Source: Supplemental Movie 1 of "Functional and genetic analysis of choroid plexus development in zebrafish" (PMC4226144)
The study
The authors use a zebrafish enhancer trap line, Et(cp:EGFP)sj2, to study the choroid plexus, the epithelial structure in the brain ventricles that makes cerebrospinal fluid. They examine its development and barrier properties and screen for mutants in which it is abnormal.

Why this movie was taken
It is part of the basic description of the line, in unmutagenised larvae. EGFP (green) marks choroid plexus epithelial cells; the line labels the diencephalic choroid plexus (third ventricle) and the myelencephalic choroid plexus (fourth ventricle, in the hindbrain region). Single panel, dorsal view of the head of a live larva, confocal, 20× objective. Z-stacks (4 µm steps) were smoothed and combined into one extended-depth-of-focus image per time point. Imaging began at about 30 h post-fertilization, with one stack every 30 min for 65 h. No clock or scale bar is visible in the first and last frames. The file has more frames than this schedule gives, so time per file frame is uncertain.

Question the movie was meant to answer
Where and when do EGFP-positive cells appear in the head, and how do their position, brightness and arrangement change over time, if at all?

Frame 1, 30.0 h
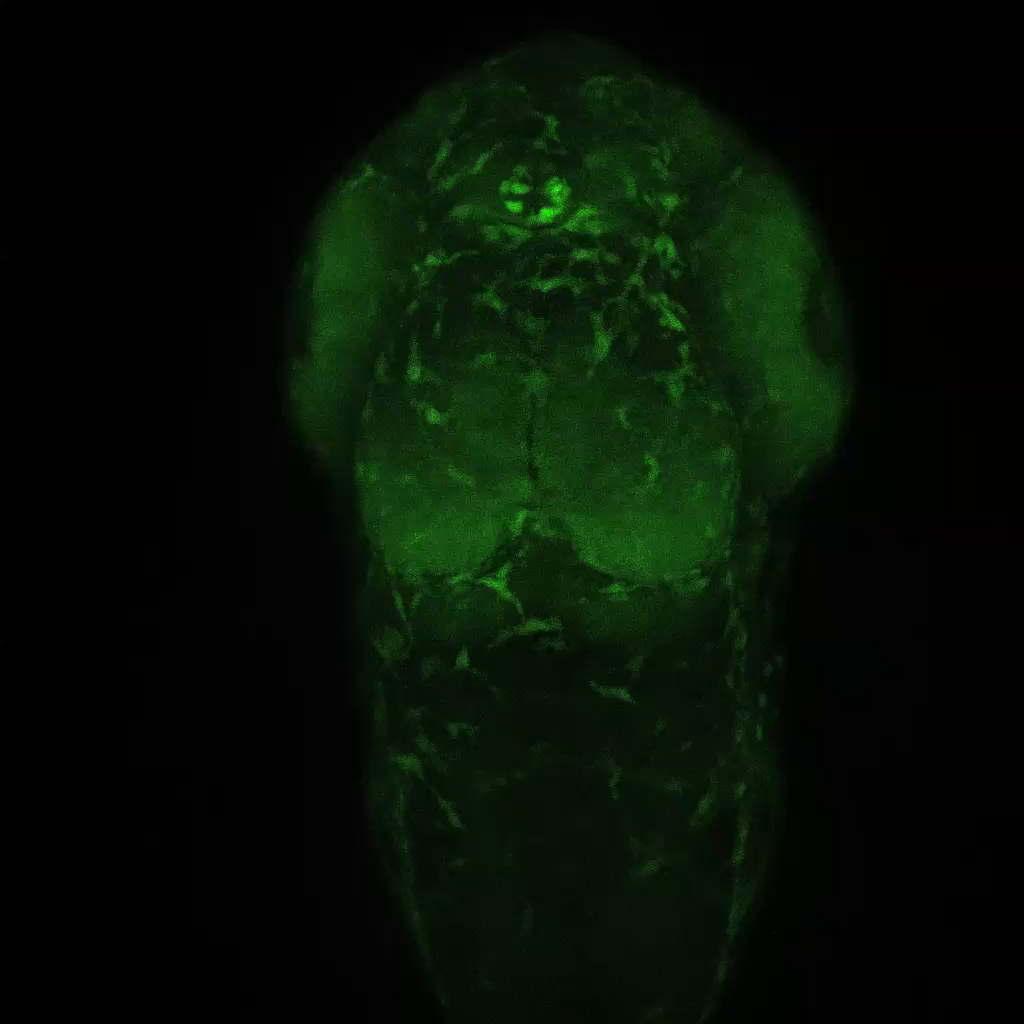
The choroid plexus is a secretory epithelium in the roof of the brain ventricles. Its cells pump ions into the ventricle, with water following, to make cerebrospinal fluid, and their tight junctions help form the blood-CSF barrier. Zebrafish build one plexus over the third ventricle (diencephalic) and one over the hindbrain's fourth ventricle (myelencephalic). In this enhancer-trap line, EGFP reports cells where the trapped enhancer is active, so the movie can show when and where each plexus acquires its cells and how they gather.

At about 30 h neither plexus is recognisable. A compact rosette of strongly EGFP-positive cells sits at the forebrain midline between the eyes. It is more likely the pineal than the diencephalic plexus: another plexus-marking line shows no forebrain plexus signal at this age [PMC2528000], and some plexus enhancer traps also label the pineal [PMC5770639]. Position alone cannot settle this. The hindbrain roof holds no comparable cluster, so the myelencephalic plexus has either not formed or not yet switched on detectable EGFP.

Dimmer, branched cells are scattered over the head and hindbrain. Their shape and dispersal suggest migratory cells, probably neural-crest-derived pigment cells, which can autofluoresce, rather than plexus epithelium. The diffuse glow of the eyes and midbrain is probably weak expression or tissue background.

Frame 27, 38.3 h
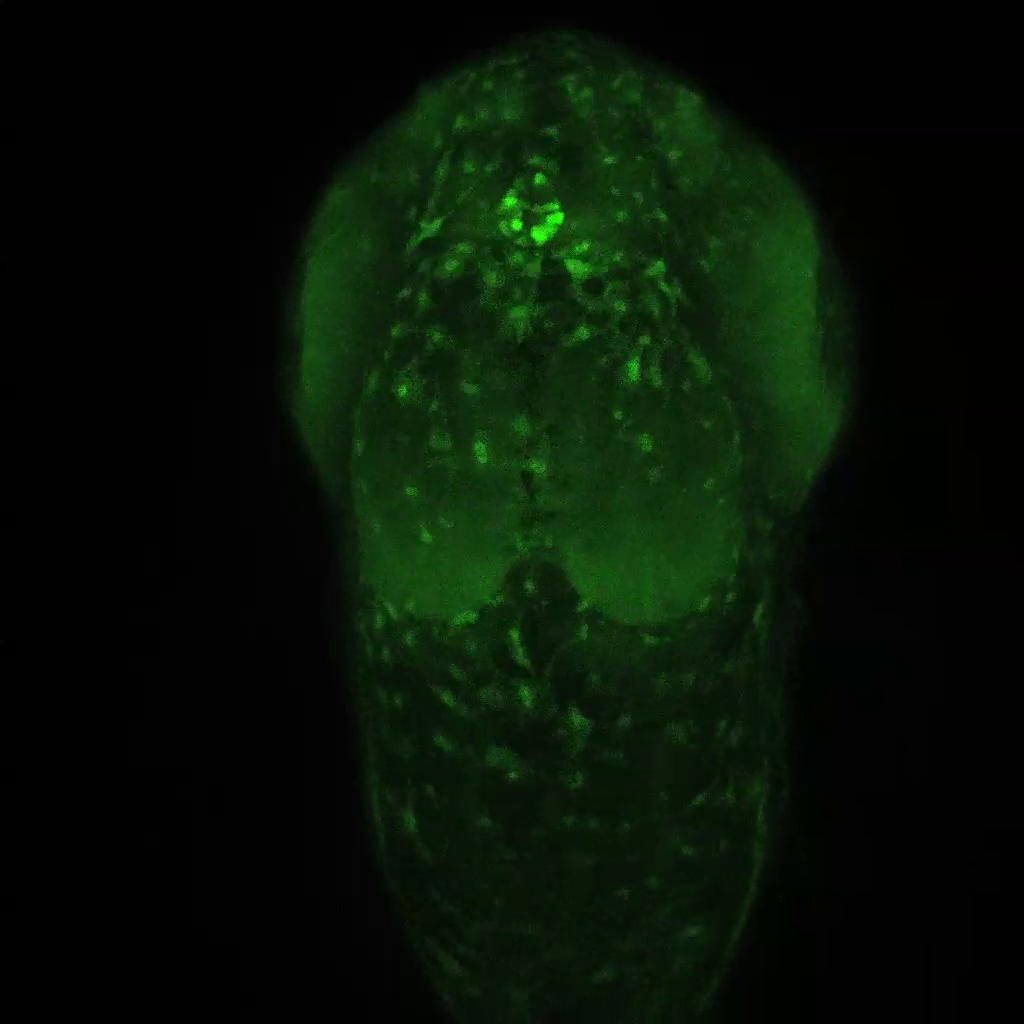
The forebrain rosette, probably pineal, keeps its cells together while the surrounding dimmer population disperses. It stays at the midline but remodels: its broad ring lengthens along the head-tail axis from about 34 h, with EGFP-positive cells at its front and the brightest cells along one side of its rear. This persistence fits a cohesive organ whose cells are rearranging, although division or newly activated EGFP could contribute. No second forebrain site has appeared that could be the diencephalic plexus, so a plexus identity for the rosette is not yet excluded.

The dimmer cells change positions and shapes, and many more come to occupy the midbrain and hindbrain surface. By the end, many have fewer long processes and are more compact and widely spaced. That supports migrating, maturing pigment cells, perhaps xanthophores, with rising autofluorescence; macrophages are an alternative for some.

Behind the midbrain, cells near the midline remain loose and shifting, so no myelencephalic plexus is recognisable yet. The midbrain lobes extend backward, consistent with tectal growth, though settling of the head early on probably contributes.

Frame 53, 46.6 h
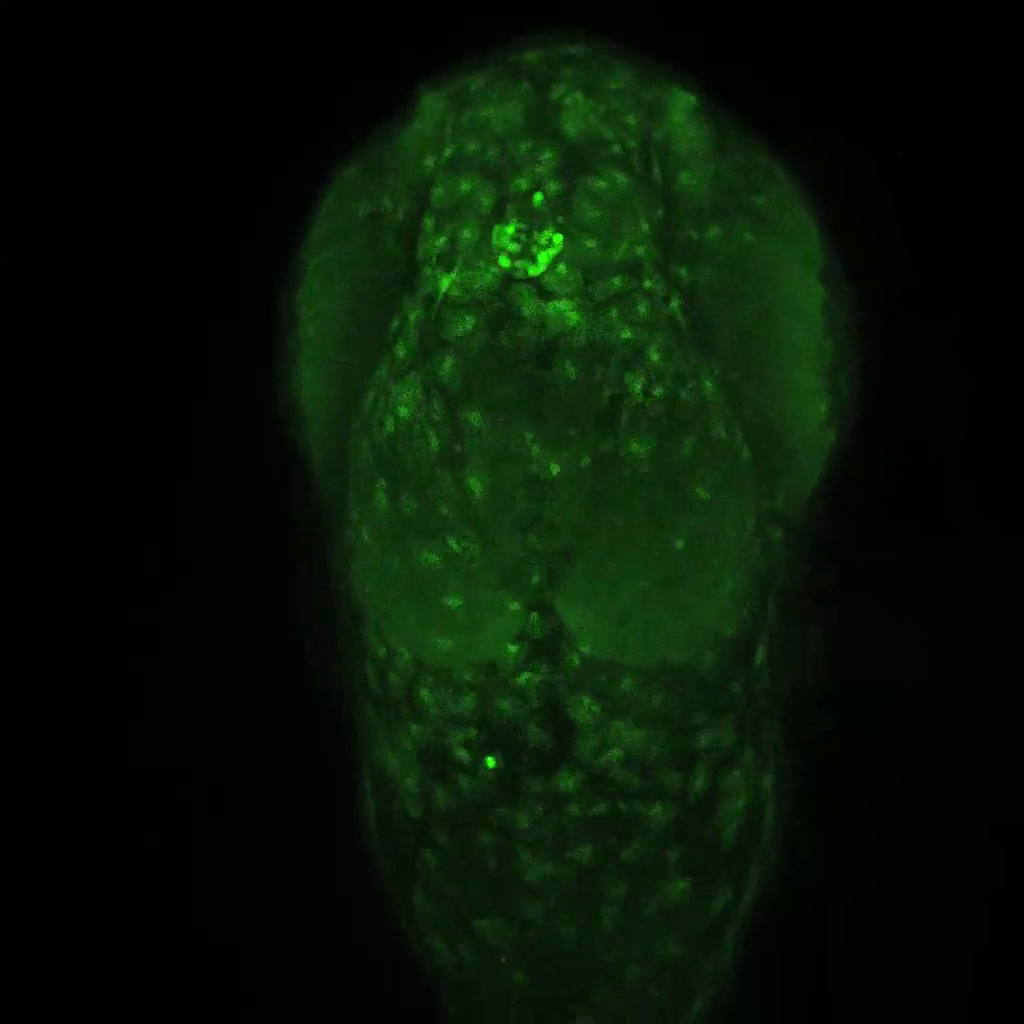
One hindbrain cell now switches on strong signal and stands out from its dim neighbours. It appears to one side of the midline at about 39 to 40 h as a faint point, then brightens and enlarges while nearly holding its place as the dim cells around it shift. That fits a resident cell activating the enhancer better than a migrating pigment cell, although a dying or autofluorescent cell remains possible. It could be an early myelencephalic plexus cell, but one cell without a midline cluster is weak evidence.

The forebrain rosette, probably pineal, resolves into more, smaller EGFP-positive cells, its centre partly fills, and its rear forms a broad cup. One cell stays slightly apart at the front. Rearrangement, division or new expression could each contribute; no division is clearly visible.

The dim hindbrain cells become rounder, more evenly spread and brighter, while the midbrain does not brighten. Pigment cells settling and spacing themselves could explain this; low-level enhancer activity in the roof is an alternative. The midbrain lobes extend further backward, consistent with continued tectal growth.

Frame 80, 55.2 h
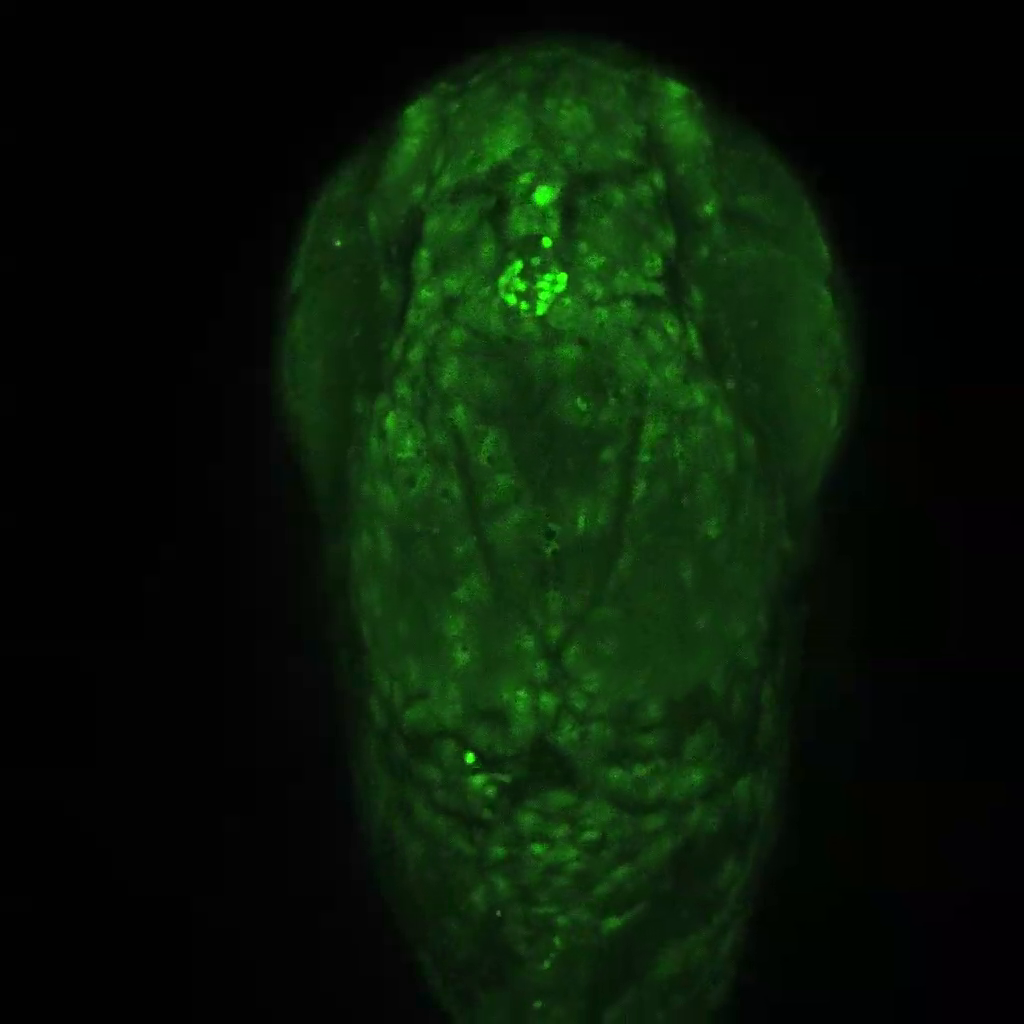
The forebrain acquires a second, separate midline EGFP-positive site, the first good candidate for the diencephalic plexus. It appears in front of the rosette as a faint transverse patch at about 50 h, then brightens and becomes compact by 55 h. It was not shed by the rosette or its lone front cell, both of which persist behind it. Enhancer activation in roof cells, perhaps with gathering toward the midline, would explain this, and it supports reading the rosette as pineal. The rosette keeps its size. It lies farther back until about 53 h and then moves partly forward, but the midbrain and hindbrain surfaces shift the same way, so tilting of the head explains this better than forebrain growth.

In the hindbrain, the bright cell drifts slightly away from the midline. A dimmer crosswise cell lights up against it from about 49 h and is separate again by 55 h. No midline cluster forms, so its plexus identity remains weak. A few small EGFP-positive spots appear near the midline farther back.

Dark paired tracks sharpen over the midbrain and converge at its rear midline. They are probably the unlabelled mesencephalic veins, which in other work join the dorsal longitudinal vein there [PMC2528000].

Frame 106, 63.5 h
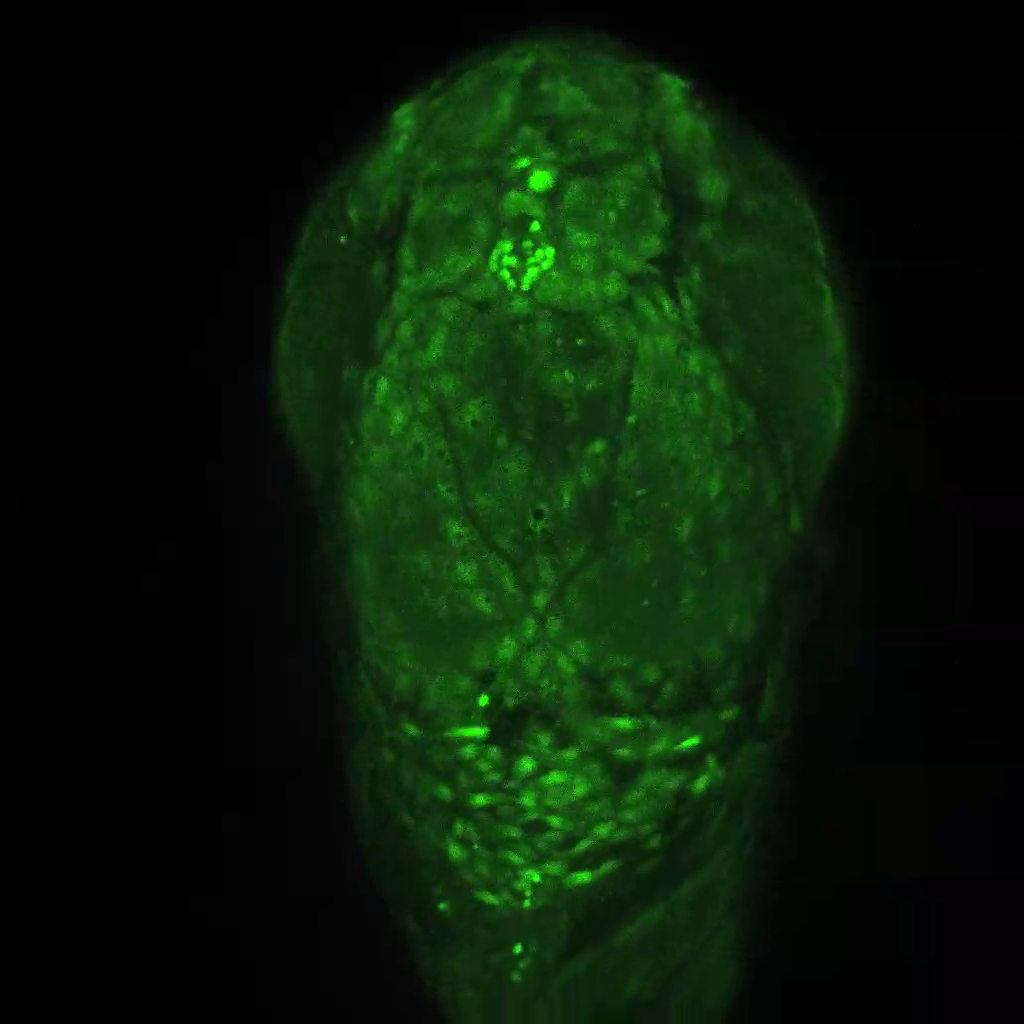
The hindbrain roof now switches on EGFP as a field, and I would take this, rather than the lone bright cell, as the emerging myelencephalic plexus or its precursor sheet. Many cells brighten gradually, more clearly after about 59 h, while the midbrain surface changes little, so a general gain in brightness is unlikely. Cells at the front and sides become spindle-shaped, lying crosswise or along the field's curved edge, whereas central cells stay rounder. That suggests tension or directed rearrangement in a thin roof epithelium. In other zebrafish work, this plexus appears at about 2.5 days as diffuse roof cells that later converge on the midline [PMC2528000], but no such convergence is clear yet. The earlier pigment-cell reading of the hindbrain cells is therefore weakened, although some may be mixed in.

Behind the field, small rounded EGFP-positive cells brighten in a short midline row and at one side. They may be caudal roof plate or hindbrain cells rather than plexus.

The lone cell moves back toward the midline, largely with the forward-shifting tissue.

The diencephalic candidate stays compact, with a smaller EGFP-positive patch strengthening just ahead of it and dim cells visible between it and the rosette. The probable pineal rosette persists.

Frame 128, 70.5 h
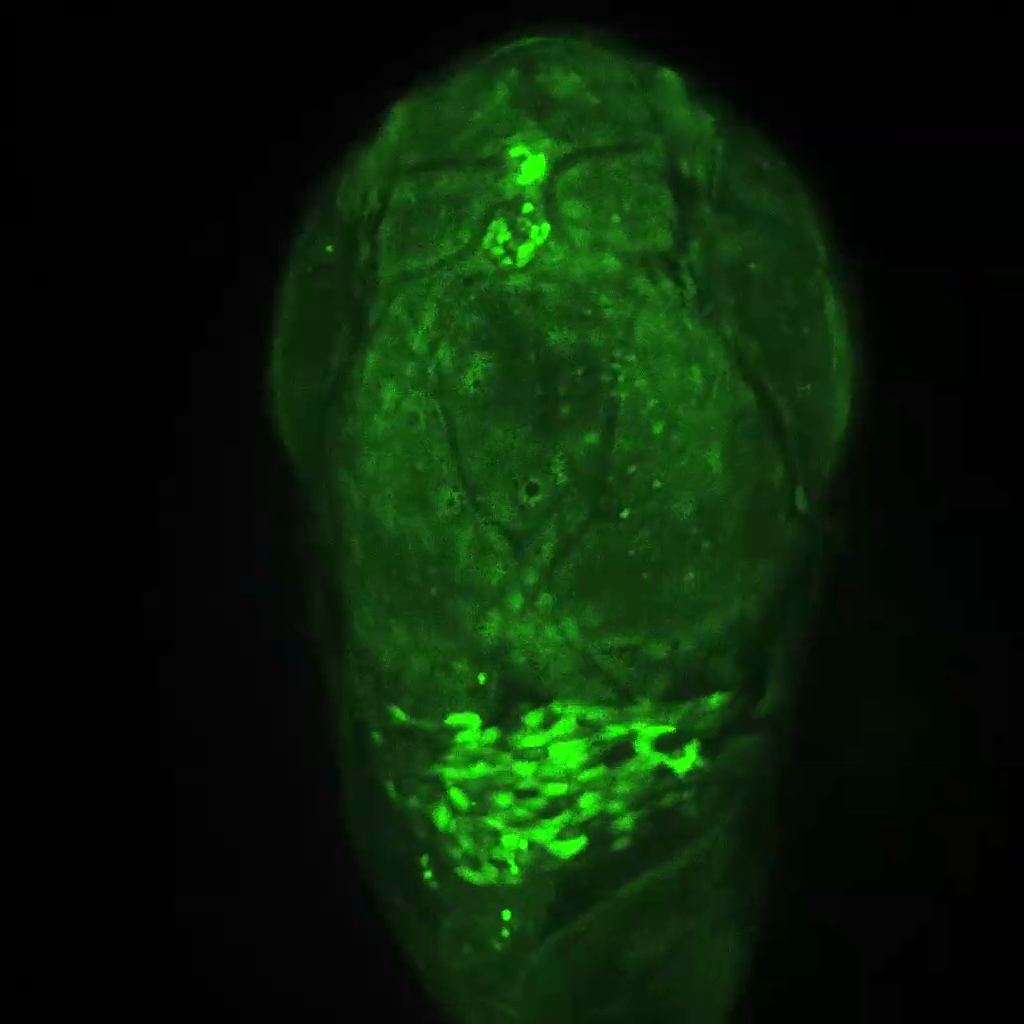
The hindbrain roof cells strengthen their EGFP expression together, which makes this sheet a much stronger candidate for the myelencephalic plexus. The increase is steady, somewhat faster after about 66 h: mean signal over the roof rises by more than half, while the midbrain gains less than a tenth, arguing for local enhancer activity and accumulating EGFP. Neighbours increasingly look joined into crosswise strands, perhaps by flattening and contact, although saturation could exaggerate this. Dark gaps persist, either non-expressing cells or spaces. The field shortens along the head-tail axis by roughly a seventh, though head tilt may contribute, but stays about as wide, so it shows no convergence on the midline. The rounded cells behind it stay separate.

The lone cell stays ahead of the field and becomes smaller and dimmer, weakening its plexus identity further.

In the forebrain, the diencephalic candidate and the smaller patch ahead of it join into one larger, lobed cluster by 70.5 h, probably through gathering plus new expression. Dark tracks beside it sharpen, probably unlabelled vessels, since this plexus carries its own fenestrated vessels in other work [PMC12365138]. The probable pineal rosette remains separate behind it.

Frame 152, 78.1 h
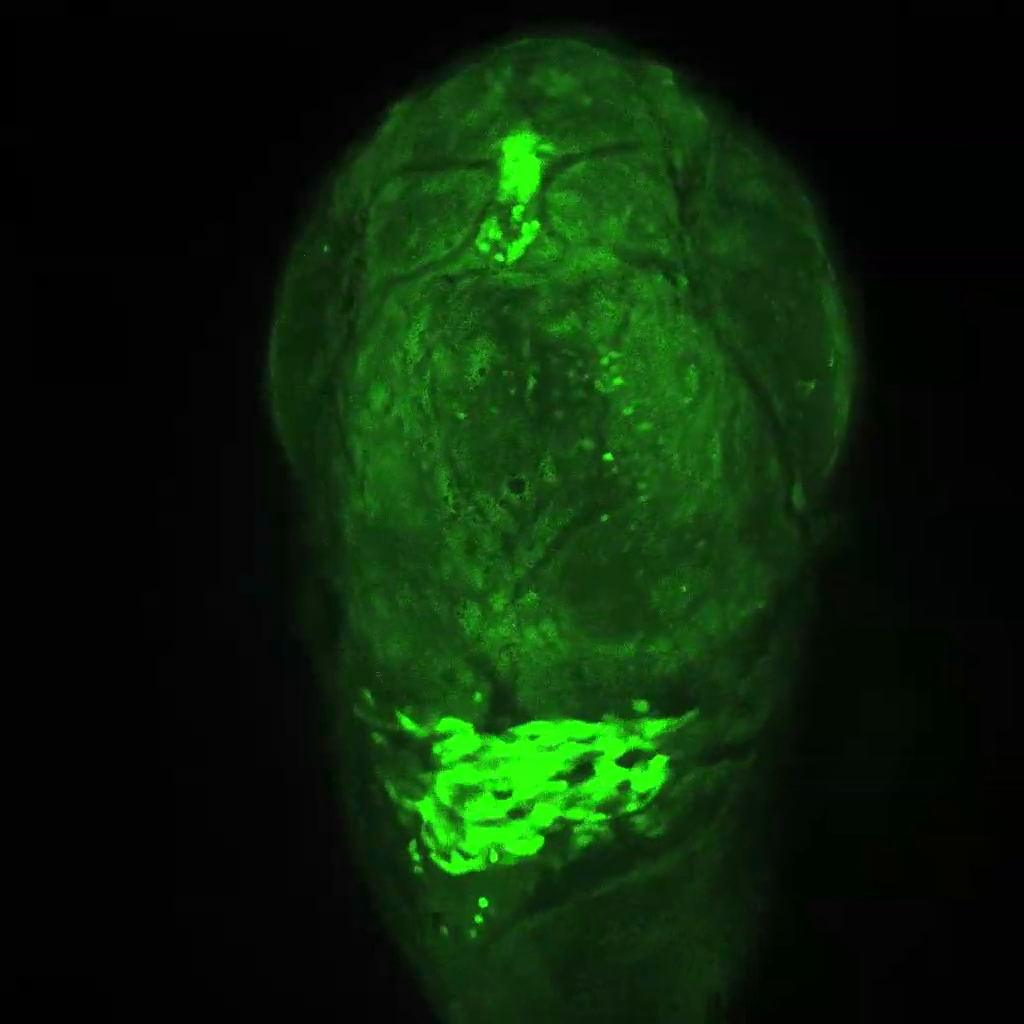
Both plexus candidates move from clusters of separate cells toward continuous epithelium. In the hindbrain roof, EGFP keeps accumulating and cells that were dim between bright neighbours catch up, mostly before about 74 h, so crosswise strands merge into a nearly continuous sheet with a few dark gaps. Cell flattening and tighter contact could help, but saturation now hides borders and may exaggerate the merging. One lateral edge moves inward and the front border retreats slightly. This could be the first sign of compaction, but tissue drift contributes and no midline cluster has formed. The lone cell fades further, and a rounded cell appears just ahead of the front border by about 73 h.

A dark midline track now reaches the notch in the sheet's front edge. It is probably the dorsal longitudinal vein, which supplies this plexus in other work [PMC2528000].

The diencephalic candidate lengthens backward into a solid block that reaches the front of the probable pineal rosette. It fills a region where dim cells already lay, favouring new expression, with gathering possible. The rosette keeps its size and separate cells, so the two populations adjoin without clearly mixing.

Small cells brighten mainly over one midbrain lobe, possibly pigment cells or tectal neurons.

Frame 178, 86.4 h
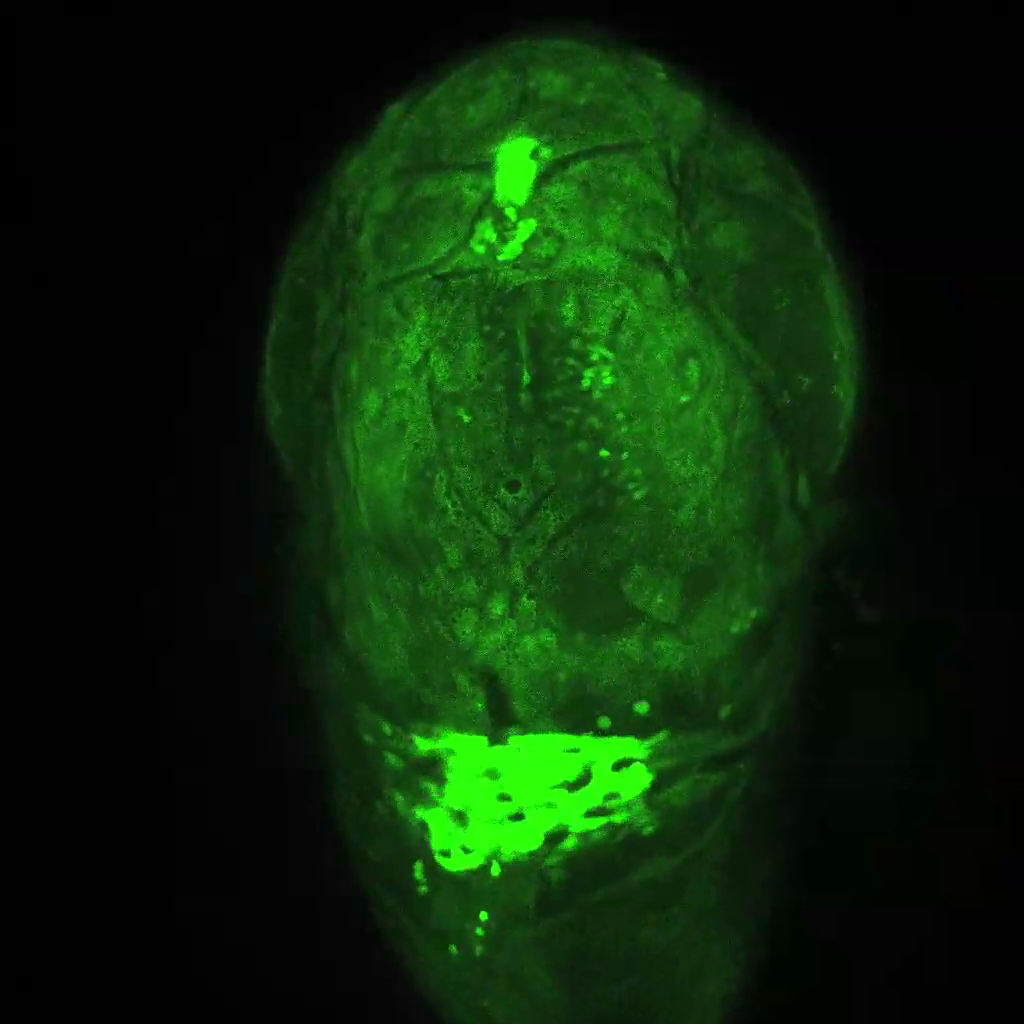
The myelencephalic plexus candidate is now consolidating and starting to compact. The gaps between its crosswise strands narrow or close through the interval, with a clear step near 83 h, leaving a few dark holes. Its front border straightens and retreats slightly backward while the rear border nearly holds, and the front corners draw inward, so the sheet loses about 8% of its length and 4% of its width. Cells pulling on shared junctions would explain this better than drift, which would carry both borders together. The sheet still spans much of the hindbrain roof, well short of a midline cluster. A second rounded cell emerges at the front border at about 80 h and is left just ahead of it as the border retreats, so not every EGFP-positive cell is held in the sheet. The probable dorsal longitudinal vein stays visible as a dark midline track meeting the front edge.

The diencephalic candidate becomes a smoother, solid block of similar size, as expected of a cohesive epithelium. The probable pineal rosette stays distinct and bright behind it.

The midbrain background also brightens, so a general gain and saturation may account for part of the gap filling. Small bright cells there multiply over one lobe, still of uncertain type.

